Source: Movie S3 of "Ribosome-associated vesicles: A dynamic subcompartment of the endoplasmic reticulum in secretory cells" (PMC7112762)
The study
The authors combine live-cell light microscopy with cryo-electron microscopy and tomography to examine the organisation of the endoplasmic reticulum (ER) in secretory cells, including insulin-secreting rat pancreatic beta-cell-derived INS-1E cells and neurons.

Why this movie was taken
It is part of the basic live description of the ER in INS-1E cells. Cells were transfected with mNeon-KDEL, a green fluorescent protein carried in the ER lumen, shown here in greyscale (bright = more marker). Imaging was by HiLo (highly inclined thin illumination) microscopy, which lights about the lowest 0.5 µm of the cell, at 37°C; images were deconvolved. There is one panel. The red rectangle marks a region of interest, probably the boxed region of the matching figure. The camera ran at 10 frames per second, but the movie's frame interval and playback speed are not stated and no clock is printed. The white scale bar is unlabelled; the matching figure panel uses 2 µm, but it is unsure that this applies here.

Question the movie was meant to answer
How is the ER marker arranged in the lower part of the cell, and does that arrangement change over time?

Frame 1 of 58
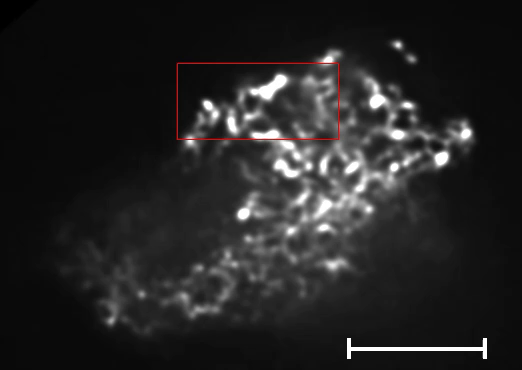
The ER of this insulin-secreting INS-1E cell is a membrane system of tubules and sheets in which proinsulin folds before it leaves for the Golgi. mNeon-KDEL sits in its lumen, because KDEL receptors return escaped protein from the early Golgi, so brightness reports how much marker-filled lumen lies in the lowest half-micrometre of the cell. In other cells, motors and microtubules pull ER tubules, atlastins fuse them into three-way junctions, and luminal proteins spread through the continuous interior. The experiment asks whether the lumen near the cell base is evenly arranged, and whether that arrangement is stable.

At this moment the lumen is strikingly uneven. Fine tubules form small loops and meshes through the middle of the cell and at its dimmer end, while the other half carries intensely bright round, elongated or curved bodies. Many of these bodies adjoin fainter tubules, as in the boxed region, where a large dumbbell-shaped one borders a loop. They are probably locally dilated ER, or pockets rich in marker, but stacked membranes or separate vesicles could look similar. Two spots at the cell margin appear detached, although thin or out-of-plane tubules might connect them. The dim end may simply lie higher above the glass. One frame cannot show movement or luminal continuity.

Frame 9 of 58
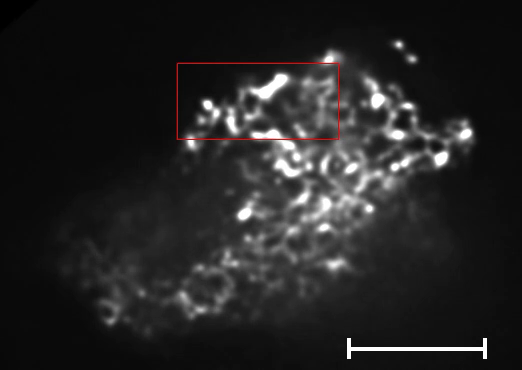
The ER is keeping its bright domains in place while remodelling on a finer scale around and within them. The boxed dumbbell, the curved bodies in mid-cell and the large bodies near the margin all hold their positions, with only small shape changes: the dumbbell looks smoother, and the round body at the inner edge of the network becomes elongated. By the clock of a companion movie that contains this sequence, frames are about 0.1 s apart, so this interval lasts under a second. That is too short to tell anchored, network-attached lumen from vesicles that are docked or merely slow.

Marker content changes locally. Beside one round body toward the pointed margin, a dimmer stretch brightens into a second elongated body, while a wedge-shaped body in mid-cell becomes smaller. On the outer side of the mid-cell mesh, a faint point fills over about two frames into a compact bright spot. Lumen there may be swelling or emptying, or membrane may be moving through the thin illuminated layer. At the dim end, a small arc becomes crisper because its centre darkens, but its faint side stays open, so it gives no sign of tubule fusion. Stable brightness differences do not show that these domains are sealed off, since a wider but connected lumen would also stay brighter.

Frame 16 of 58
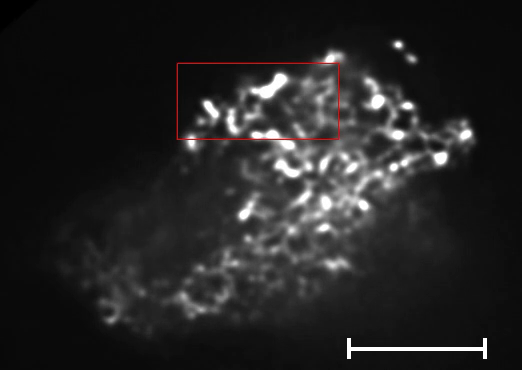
The ER keeps its broad pattern of marker-rich domains while small pieces of lumen merge, shift and vanish between them. The dumbbell and the large bodies near the pointed margin stay put, but at the outer end of the boxed region two neighbouring spots join early into one short rod. This could be lumen filling or widening between two swellings of one tubule, or membrane fusion; two bodies sliding into optical overlap is also possible.

A small round body beside the curved mid-cell domain brightens at first, then fades over about four frames, perhaps by emptying, merging with its neighbour or leaving the illuminated layer. The spot on the outer side of the mid-cell mesh roughly doubles in area and, from about frame 12, creeps inward by about half its own width. A swelling that fills while it is displaced would fit lumen gathering in a tubule pulled by motors or growing microtubules, though neither is labelled. The body at the inner edge gains a brighter extension toward the adjacent tubule, supporting attachment to the network without proving a shared lumen.

The dim-end arc remains open on its faint side, with a still darker centre, so it continues to give no evidence of fusion.

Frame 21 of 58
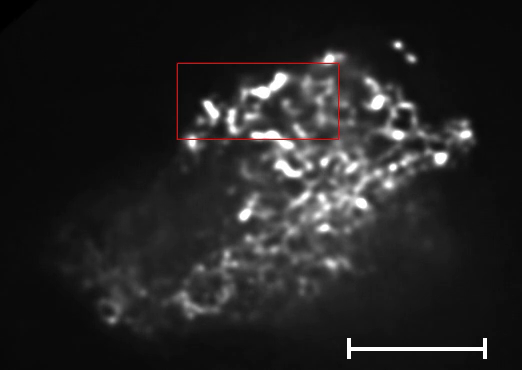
The ER is reshaping its marker-rich domains without moving most of them, suggesting that they are deformable lumen rather than rigid compartments. The boxed dumbbell keeps its place while a narrow waist develops late between its two lobes, still bridged by signal. This could be tubule constriction, or membrane tilting within the illuminated layer; it does not show fission. Along the lower edge of the box, neighbouring swellings even out into a more continuous rod.

A compact mid-cell body becomes wedge-shaped and then resolves into two smaller bright points, while the marker in its immediate surroundings stays about constant. Lumen is therefore being redistributed locally, as in one swelling becoming two, rather than visibly draining away. The swelling on the outer side of the mid-cell mesh keeps enlarging and edges further inward. Toward the pointed margin, a rounded body flattens into a bar along a polygonal loop, supporting its being a swelling of that tubule.

Inside the box a hooked tubule appears early and persists, probably by growing or moving into the layer. At the dim end the faint side of the arc becomes just visible, so it looks nearly closed; a change of focus would explain this as well as tubule growth.

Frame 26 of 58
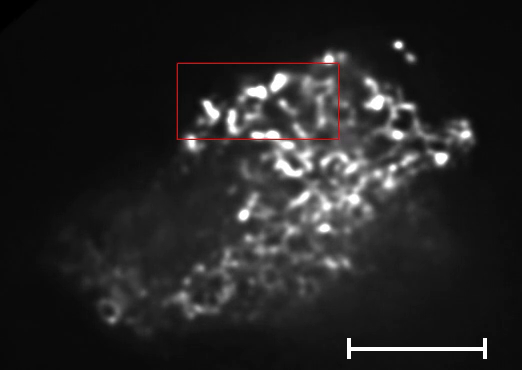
The ER is now dividing some of its marker-rich domains into separate swellings. The waist of the boxed dumbbell thins at once, a dark gap parts the lobes by frame 23, and it is deepest at frame 25 before starting to fill slightly. The lobes themselves barely move, so marker is lost from the neck rather than the bodies being pulled apart. The long body along the box's lower edge also becomes beaded. Tubule narrowing, with lumen shifting into the neighbouring swellings, is probable. In COS-7 cells, reticulon-driven fission was recognised by the two ends snapping apart [PMC6876568], which does not happen here, though fission without recoil, or a neck too thin or too high to detect, cannot be excluded. Proteins crowding the neck could also exclude marker without constriction [PMC6742417].

The finer network is remodelling too. The hooked tubule in the box straightens into an oblique rod, and in mid-cell a spot and an adjoining piece join into a continuous arch, by filling or fusion. The swelling on the outer side of the mid-cell mesh, which had been enlarging and creeping inward, now slides faster toward the mesh, and a faint loop is left visible beside its former place. That fits a swelling travelling along a tubule or being pulled with it, showing that not every domain is anchored.

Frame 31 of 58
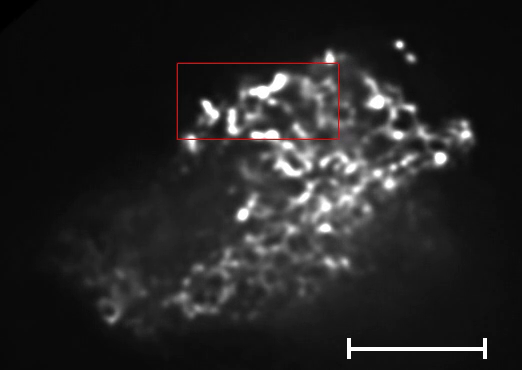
The ER is rejoining the domain it had just divided. The dumbbell's lobes come into contact about midway through the interval, and the bridge then thickens until they form one bent, marker-rich body, while their outer ends barely shift. So the "dividing" in my last note was reversible, and the gap lasted only about 0.7 s. The simplest reading is a thin neck that persisted, narrowed below detection and then refilled with lumen. Fission followed by fusion, perhaps by atlastin, would have to be completed within that time; a neck dipping back into the illuminated layer would look much the same.

Just beneath it, the upper end of the oblique rod draws toward the dumbbell and rounds into a spot, while the stretch behind it fades. Lumen is probably being redistributed along this tubule, or the tubule is being pulled. In mid-cell, the swelling that has been sliding in from the outer side reaches the mesh, elongates and breaks up into the tubules there, losing its compact bright core as it goes. A travelling swelling that spreads into the network on arrival favours a shared lumen, although slipping out of the layer remains possible. Nearby, a rod extends until it meets a small swelling. Most other large domains hold still.

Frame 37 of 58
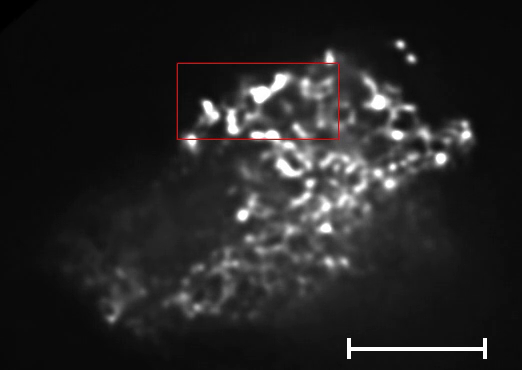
The ER is gathering lumen into the boxed dumbbell. The spot that had rounded up beneath it first appears as a spur on the lower lobe, then is absorbed, and that lobe shortens and rounds into a compact, plumper body; the whole bright dumbbell gains about a tenth in area. Since the rod behind the spot had already faded, a tubule's contents have probably retracted or drained into the swelling, although membrane fusion or optical overlap could look similar. The waist narrows again once the lobe has rounded but stays bridged, supporting a deformable neck over repeated fission and fusion. The outermost rod of the box does the same: a faint cleft crosses it for about three frames and then fills.

Elsewhere the tubules rearrange while the large domains hold still. At the box's inner side, diffuse patches resolve into a cup-shaped tubule that persists, by filling or by settling into the illuminated layer. In mid-cell, the swelling at the end of the extended rod rounds up and the signal joining it to the rod thins, so it is being set apart as a bead. The bright body at the end of the arch loses its compact shape as a curved tubule beside it becomes clearer, consistent with lumen spreading along the network. The dim-end ring fades to a partial arc again, so it still gives no evidence of lasting fusion.

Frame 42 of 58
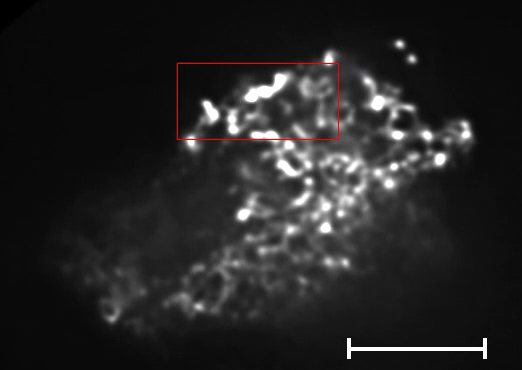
The ER is spreading the boxed dumbbell's compact lobe back out along its axis, so the gathering in my last note was temporary. From about the second frame the plump lower lobe extends outward and flattens, the waist fills, and by the end the body is a bent chain of about three joined swellings, while its other end barely moves. Lumen is probably redistributing along one deformable tubule, or the tubule is being pulled outward; tilting within the thin illuminated layer could contribute.

Marker is meanwhile concentrating at small points elsewhere. A stretch of tubule at the polygonal loop near the pointed margin rounds up progressively into a bright spot, and another swelling sharpens on the tubule just below the box. The short upright body in the box instead narrows into two beads. These changes in place fit local swelling and constriction of network-attached lumen. The cup-shaped tubule blurs and dims, so it was less lasting than I suggested, while most large domains stay put.

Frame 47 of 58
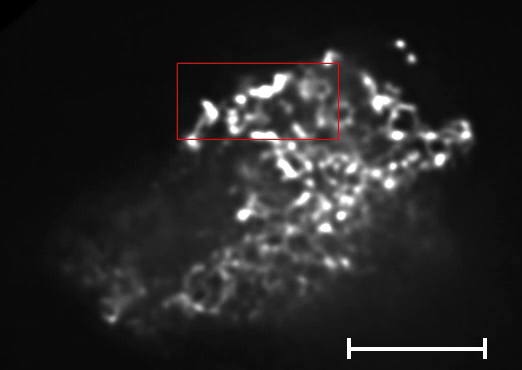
The ER is pinching a swelling away from the end of the boxed chain, so the spreading in my last note led to separation. The outermost bead extends and its neck thins over the first two frames; a dark gap follows, and the bead, now round, shifts further outward while the rest of the chain stays put. Unlike the earlier split, where the lobes barely moved, this one includes displacement. Probably the swelling is sliding or being pulled along a tubule too thin to detect, though fission, or a neck leaving the illuminated layer, would look the same.

At the outer end of the box a thin strand strengthens until it joins the outermost rod to the spot at the lower corner, so the ER is filling, extending or bringing into the layer a tubule between two domains that had looked separate.

Elsewhere, lumen flattens and redistributes. The spot that had rounded up at the polygonal loop spreads back into a short bar, so that swelling was temporary. A compact body across the loop becomes wedge-shaped, extending toward the adjoining tubule, while a mid-cell spot brightens in place. At the box's inner side, the blurred cup resolves into a small ring, suggesting that it had partly been out of focus rather than lost.

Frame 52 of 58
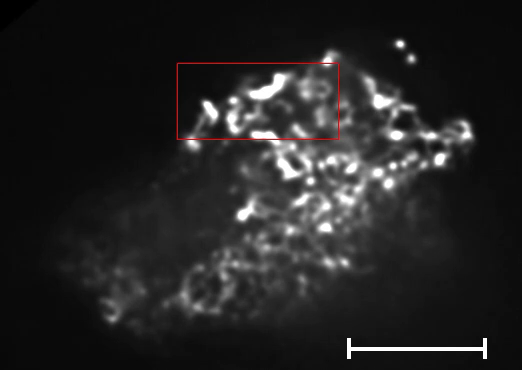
The ER is moving the freshly separated bead across to a neighbouring tubule while its marker content falls. The bead continues outward step by step, loses about half its bright area by frame 51, and then nearly pauses above the upright body, whose two beads merge into a smooth hook continuous with a side tubule. The dumbbell-derived chain it left stays put and evens into a crescent. This directed path favours a swelling sliding along a tubule too thin to detect and losing some content to it, but a detached vesicle docking there would look similar, and contact does not prove fusion.

In mid-cell, a bright round body drifts by about half its width while it shrinks and dims over the first three steps, and is nearly gone by the end. A thin arch beside it grows clearer, so its lumen may have drained into the mesh, although leaving the illuminated layer is possible. Higher in the mesh, one stretch of the older arch abruptly fills into a compact body. At the network's inner edge, the bright body stretches toward its adjoining tubule, again consistent with attachment. Most large domains keep their positions.

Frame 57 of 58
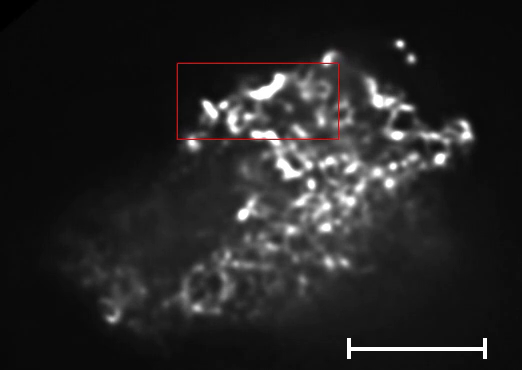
The ER is carrying the travelling bead onward to the outermost rod of the box, so the stop above the upright body was only a pause. The bead moves outward at a nearly constant rate, now without shrinking further, and ends close against the rod, while the rod and the dumbbell-derived crescent stay put. Since separation it has averaged about 0.6 to 0.7 µm per second if the unlabelled bar is 5 µm, or about 0.26 if it is 2 µm. Directed, stop-and-go travel at such speeds fits pulling by a microtubule motor, though no motor or microtubule is labelled. A faint trace behind it, toward the crescent, favours a swelling sliding along a thin tubule, although a vesicle carried by a motor would follow a similar path, and contact does not prove fusion. Meanwhile the strand from the rod to the spot at the box's lower corner fades, by narrowing, draining or leaving the illuminated layer, so that connection was visible for little more than a second.

In mid-cell, the arch breaks up into short oblique pieces, while a nearby spot brightens and lengthens in place. The small arc inside the box also shrinks to a dim spot. Fine lumen is therefore still redistributing, while most large marker-rich domains hold their positions, as they have over the few seconds recorded.

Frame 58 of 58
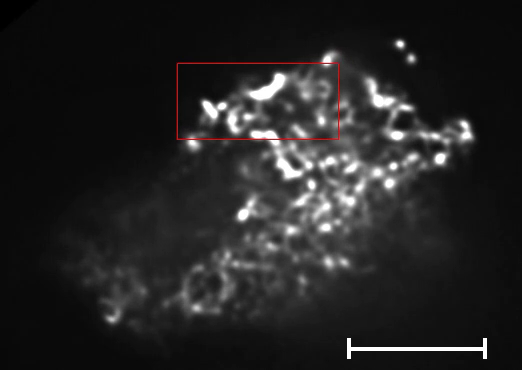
The ER keeps remodelling at its usual small pace over this single step of about 0.1 s. The travelling bead advances as far as in the preceding steps and the dark space between it and the outermost rod fills with signal, so the two now touch while remaining distinguishable. The movie therefore ends without showing whether their lumens join. The dumbbell-derived crescent, the hook and the large domains near the pointed margin hold both place and shape.

Taken together, the lumen near this cell's base stays unevenly distributed: marker-rich domains that mostly last through these few seconds sit among fine tubules that rearrange, while some domains reversibly pinch and refill, release a moving bead, or travel into the mesh and disperse. A deformable network of swellings joined by thin necks probably explains this best, but separate ER-derived vesicles that dock and fuse remain possible. Light microscopy of one thin layer cannot settle continuity; photobleaching recovery or electron tomography could test it.

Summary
In this INS-1E cell, mNeon-KDEL reports marker-filled ER lumen within about half a micrometre of the glass. The sequence has no clock, but it matches the last part of a clocked companion movie of the same cell (about 52.0 to 57.6 s there), so frames are about 0.1 s apart and the movie lasts about 5.6 s (two frames are repeats). The lumen stays uneven throughout: marker-rich domains, concentrated in one half of the cell, lie among fine tubules and loops. Most large domains hold position from frame 1 to 58, while smaller lumen elements brighten, fade, bend or join.

The boxed dumbbell shows this plasticity best. Its waist narrows by frame 21, parts at about frames 22–23 and is rejoined by frame 29, a gap of about 0.7 s. It absorbs a small spot (frames 32–34), extends into a chain by frame 42 and releases a bead by frame 45. The bead moves outward, pauses near frames 51–52 and touches the outermost rod at frame 58. On the outer side of the mid-cell mesh, another swelling fills (frames 6–23), slides inward and disperses into the mesh (frames 27–31). Swellings joined by thin, changeable necks probably explain this best, but docked ER-derived vesicles remain possible.

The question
The movie answers the question partly. It shows clearly that the marker is unevenly arranged near the cell base, in bright round, elongated or curved domains among dimmer tubules (frame 1, still evident in frame 58). It also shows that this arrangement is stable overall for several seconds yet locally dynamic. That stability should not be stretched further: in the companion movie, only three of the ten large domains checked were already bright 52 s earlier, against eight of ten 10 s earlier. Overall signal stays constant, so local fading is not general bleaching. The movie does not show whether the domains are continuous with the tubules or separate vesicles, because thin necks may go undetected or leave the illuminated layer. Absolute sizes remain uncertain: the smallest spots would be about 250–300 nm wide if the bar is 5 µm, but only 100–125 nm, finer than this microscopy normally resolves, if it is 2 µm, so 5 µm is more likely. One cell cannot show how typical this is.

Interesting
First, the dumbbell parts and rejoins within about a second with its lobes nearly stationary. The neck may act as a reversible gate on luminal exchange. Reticulon-driven fission in COS-7 cells ends with the tubule ends snapping apart [PMC6876568], which is not seen, and gaps in luminal marker need not be constrictions [PMC6742417]. I am confident of the gap in signal, but not of membrane fission. Photobleaching one lobe before, during and after parting, with a membrane marker, would test it.

Second, two swellings travel: the one that disperses into the mesh and the bead released from the dumbbell. The bead averages about 0.6–0.7 µm per second if the bar is 5 µm, compatible with a microtubule motor. In the companion movie it merges visually with the rod within about 0.2 s of the end of this one, and the two become a single plumper body. Movement and merging of signal are clear; mechanism and membrane fusion are guesses. Labelled microtubules, nocodazole and correlative cryo-tomography would help.

Third, some loops persist around dark spaces, including a large ring toward the dim end (frames 1, 21, 47, 58; less distinct in 37) and the polygonal loop near the pointed margin. They may enclose an organelle, or simply be stable network meshes. I am moderately sure they persist, but unsure of their contents. Co-labelling mitochondria, lysosomes and insulin granules would test this.

